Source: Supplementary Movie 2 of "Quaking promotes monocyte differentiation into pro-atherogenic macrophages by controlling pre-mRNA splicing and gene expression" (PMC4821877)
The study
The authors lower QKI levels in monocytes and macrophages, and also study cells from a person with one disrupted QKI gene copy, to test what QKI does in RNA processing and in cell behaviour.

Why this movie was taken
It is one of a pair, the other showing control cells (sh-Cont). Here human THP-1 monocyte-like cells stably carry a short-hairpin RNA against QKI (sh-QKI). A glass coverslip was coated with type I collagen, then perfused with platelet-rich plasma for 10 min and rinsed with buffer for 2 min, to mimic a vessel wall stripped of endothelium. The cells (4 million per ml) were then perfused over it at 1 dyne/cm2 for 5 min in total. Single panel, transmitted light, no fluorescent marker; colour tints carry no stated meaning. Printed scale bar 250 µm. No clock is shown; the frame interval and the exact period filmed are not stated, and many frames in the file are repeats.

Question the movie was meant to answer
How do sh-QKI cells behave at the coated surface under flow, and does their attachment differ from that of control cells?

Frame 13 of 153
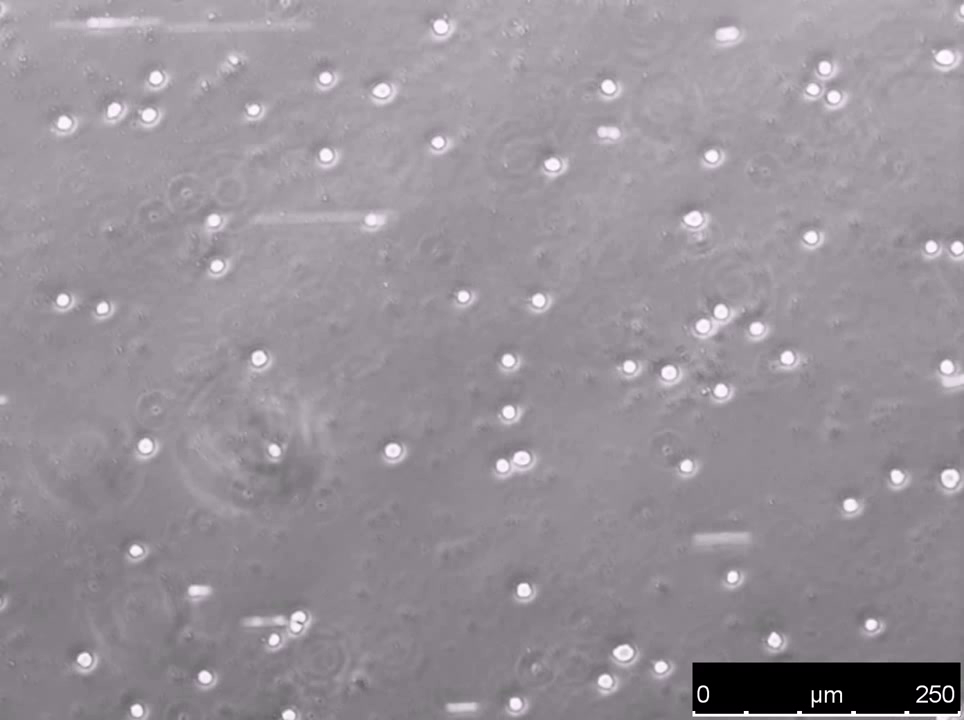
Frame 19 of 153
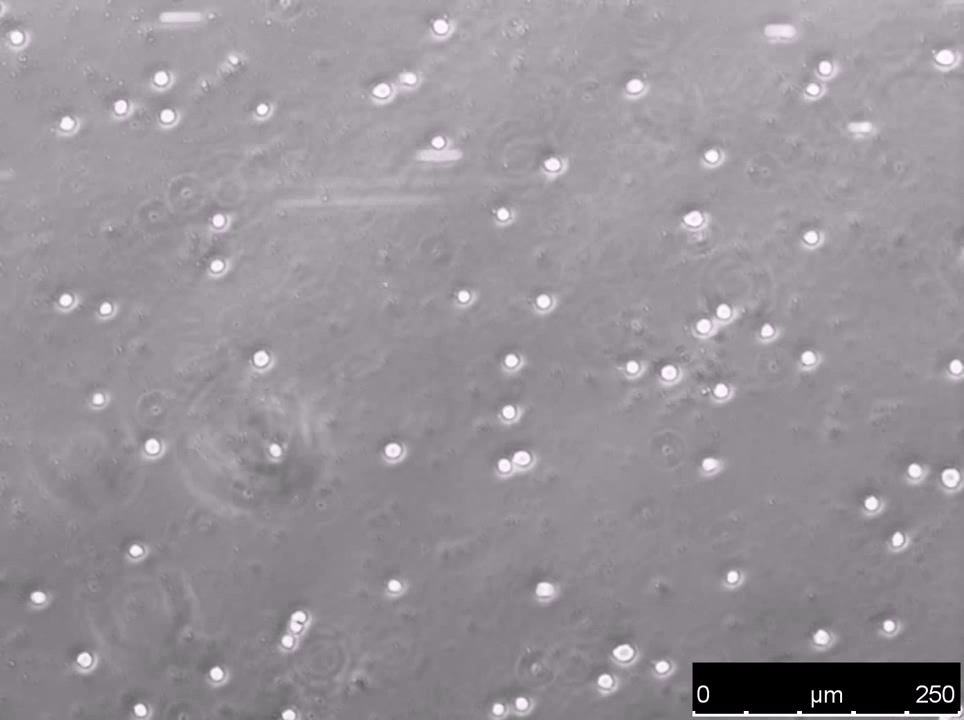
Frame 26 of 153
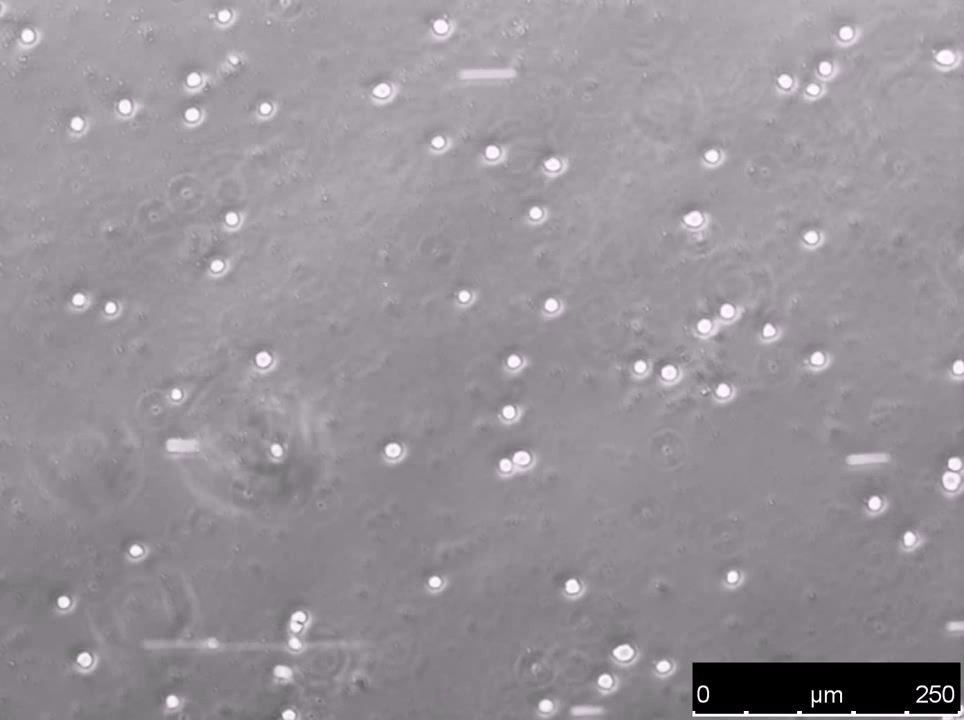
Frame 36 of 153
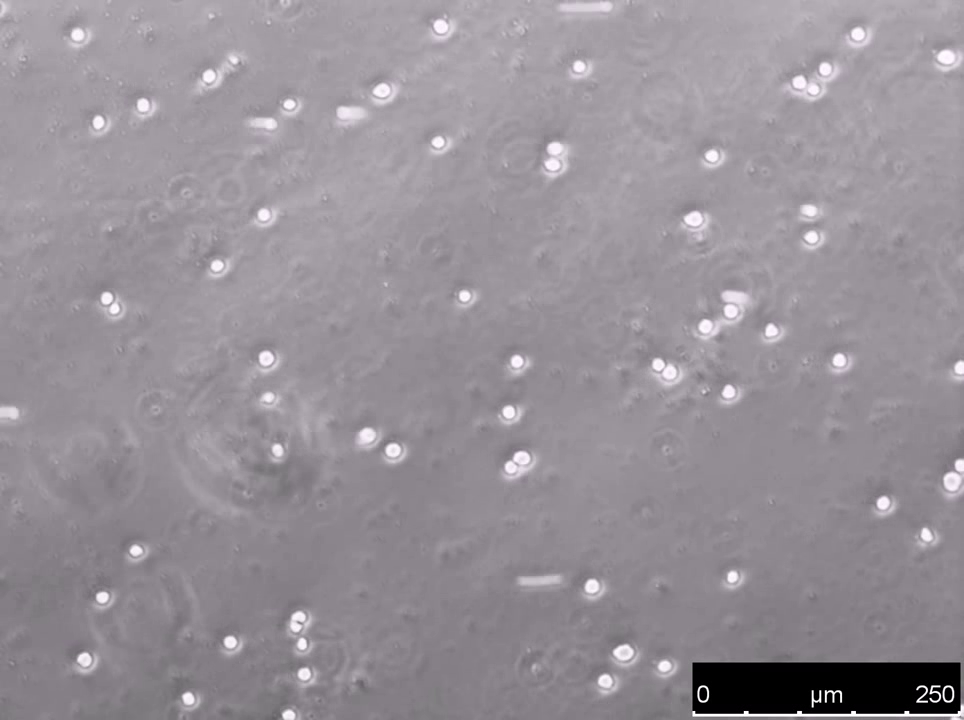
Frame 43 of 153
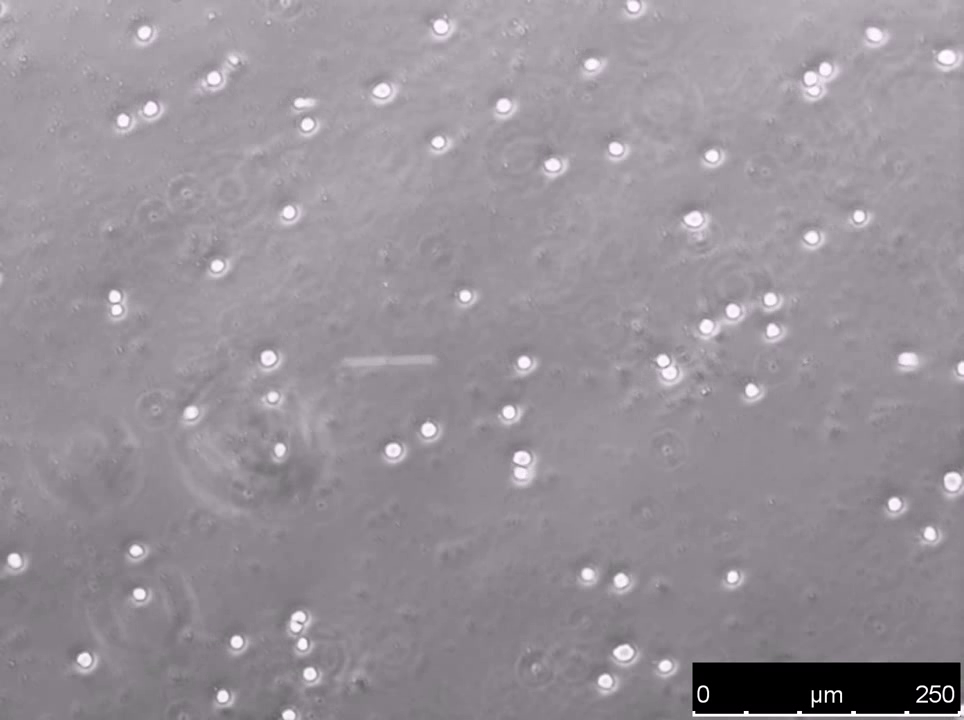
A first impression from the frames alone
One sh-QKI cell passes from rolling to near-complete arrest by smooth slowing on the grainy patch. Read from the contact sheets, this cell creeps up to the fixed cell (frames 9-53), advances about 14 µm on clearing it (53-57), then takes steadily smaller steps: roughly 5-8 µm around frames 57-66, 1-3 µm around 69-109, and about 2 µm in total over frames 131-153. The notes stress exchange and the lasting subset; this looks like one complete roll-to-arrest conversion, slow and graded rather than an abrupt stop. It implies that sh-QKI cells can still strengthen adhesion, so the defect may be a lower probability or slower rate of conversion. That it reflects integrin recruitment is inference; locally denser ligand would give the same curve.

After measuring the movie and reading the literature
One captured cell slows in stages, nearly stops
One QKI-depleted monocyte-like cell caught on the coated glass does slow almost to a standstill, but in separate stages with a jump rather than by smooth braking, and the film cannot show whether its grip strengthened or the stop would last.

The cell is real and is one cell. It appears abruptly just upstream of a large fixed cell on the grainy patch, moves round it and ends about 48 µm beyond it, nearly still. Only about 46 of the 153 frames are distinct images, and all measurements use those.

The slowing is staged, not smooth. The cell slows after capture, speeds up until it meets the fixed cell, inches round it, and jumps about 13 µm on clearing it. Its steps shrink over the next few images to a creep of about 1.1 µm per image for some 13 images. Near frame 119 the creep falls again, to about 0.3 µm per image at the end. A relaxation with two creep speeds fits better than four smoother curves, though the break was chosen from the data and the creep may have been falling weakly beforehand. The flow shows no sign of falling, and the last creep is above drift.

What this means for adhesion is only partly supported. Near-arrest after rolling does occur in sh-QKI cells: in 3 of 32 movers by a simple speed rule, against 10 of 41 in the control film. One other sh-QKI cell kept its slow state for more than 35 images. But the target is slow for only about ten images, and some slowed cells roll on: 4 of 7 in sh-QKI and 3 of 9 in control within six images, a difference well within chance. A strengthening grip, a pause, and a stickier spot cannot be separated without a shear step, an integrin block or a reporter. Two neighbours sped up in the same region, so place alone does not set the outcome, and the slower motion around the patch is not established cell by cell (p=0.07).

Checking also removed a claim of mine. Steps that shrink after a jump looked general, but steps before a jump are just as large in both films, so that pattern came from how I picked events.

The paper reports continued rolling and poor firm attachment, yet Fig. 7c counts some attached sh-QKI cells, and Fig. 7d shows similar adhesion once integrins are forced active. That sh-QKI cells keep some adhesive capacity is already implied. No tracks appear in Fig. 7 or the supplement. Jumps followed by smaller steps are known in neutrophils, with tethers seen, and tether-limited slow motion is modelled for THP-1 cells. What remains new is one cell's track.

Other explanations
1. Adhesion strengthening (more or stronger bonds, perhaps integrins). About 20%. For: the unprompted final slowing, and the long-held slow state of 1 other cell. Against: no single graded curve, no visible spreading, only about 10 slow images. Needed and not available: a shear step, integrin block or reporter.

2. Locally denser ligand or debris alone. About 10%; likely a contributor. For: a later cell stopped and crept at the target's capture site with a similar upstream nub, and 1 cell on a nearby line made nearly the same steps over x=689-699. Against: 2 neighbours in the region sped up. The slower motion around the patch seen in pooled steps does not survive a per-cell test without the target: 4 cells, median 1.35 px, against 27 elsewhere, 3.77 px, p=0.07.

3. Wake of the fixed cell. Under 5% for the final slowing, when centres are about 48 µm apart; possible just after release.

4. Cell swap: rejected in every distinct image.

5. Falling flow, drift or repeated frames: rejected.

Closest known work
Nearest: PMC4928115 (opened in passages), mouse neutrophils on P-selectin at 10 dyn/cm2: a tether break gives a jump 1.7 times the next step (n=22). Same: a jump followed by smaller steps. Differs: cell type, higher shear, sub-second sampling, tethers seen directly.

PMC3656870 (opened in passages): THP-1 on VCAM-1 by AFM, with a model in which more tethers lower cell velocity. Differs: no rolling tracks in the passages read, no platelets, no QKI.

PMC5434452 (opened in passages): primary monocytes roll on and firmly adhere to collagen I under flow. Differs: no platelets, no single-cell deceleration in the passages read.

PMC9692129 (opened in passages): neutrophils; integrins slow rolling, with rolling-to-arrest within 30 s on P-selectin/ICAM-1/IL-8.

PMC3410440 (opened in passages): review; VLA-4 supports rolling and firm adhesion.

PMC8860092 (abstract only): QKI and Itga7 splicing in muscle stem cells.

Left as new: only the track of one sh-QKI THP-1 cell on this surface.

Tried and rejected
Single exponential and smooth alternatives for the slowing (fit worse). Cell swap, falling flow, drift, repeated frames. My own claims tested on return and dropped: jump-then-slow as a general signature (selection effect); patch cells slower (p=0.07, n=4); sh-QKI pauses reversing more often (not significant). Rank trend over all tracks: 3 of 29 sh-QKI movers slow and 7 speed up; 9 of 35 sh-Cont movers slow and 6 speed up, not tested between groups. The 8 sh-QKI slowing tracks were viewed and stay on cells, though two sit in clusters and one starts on a streak, so an exchange there is possible; sh-Cont tracks were not hand-checked. The first all-movie run stopped on a missing control frame and was rerun. One search gave only irrelevant papers.

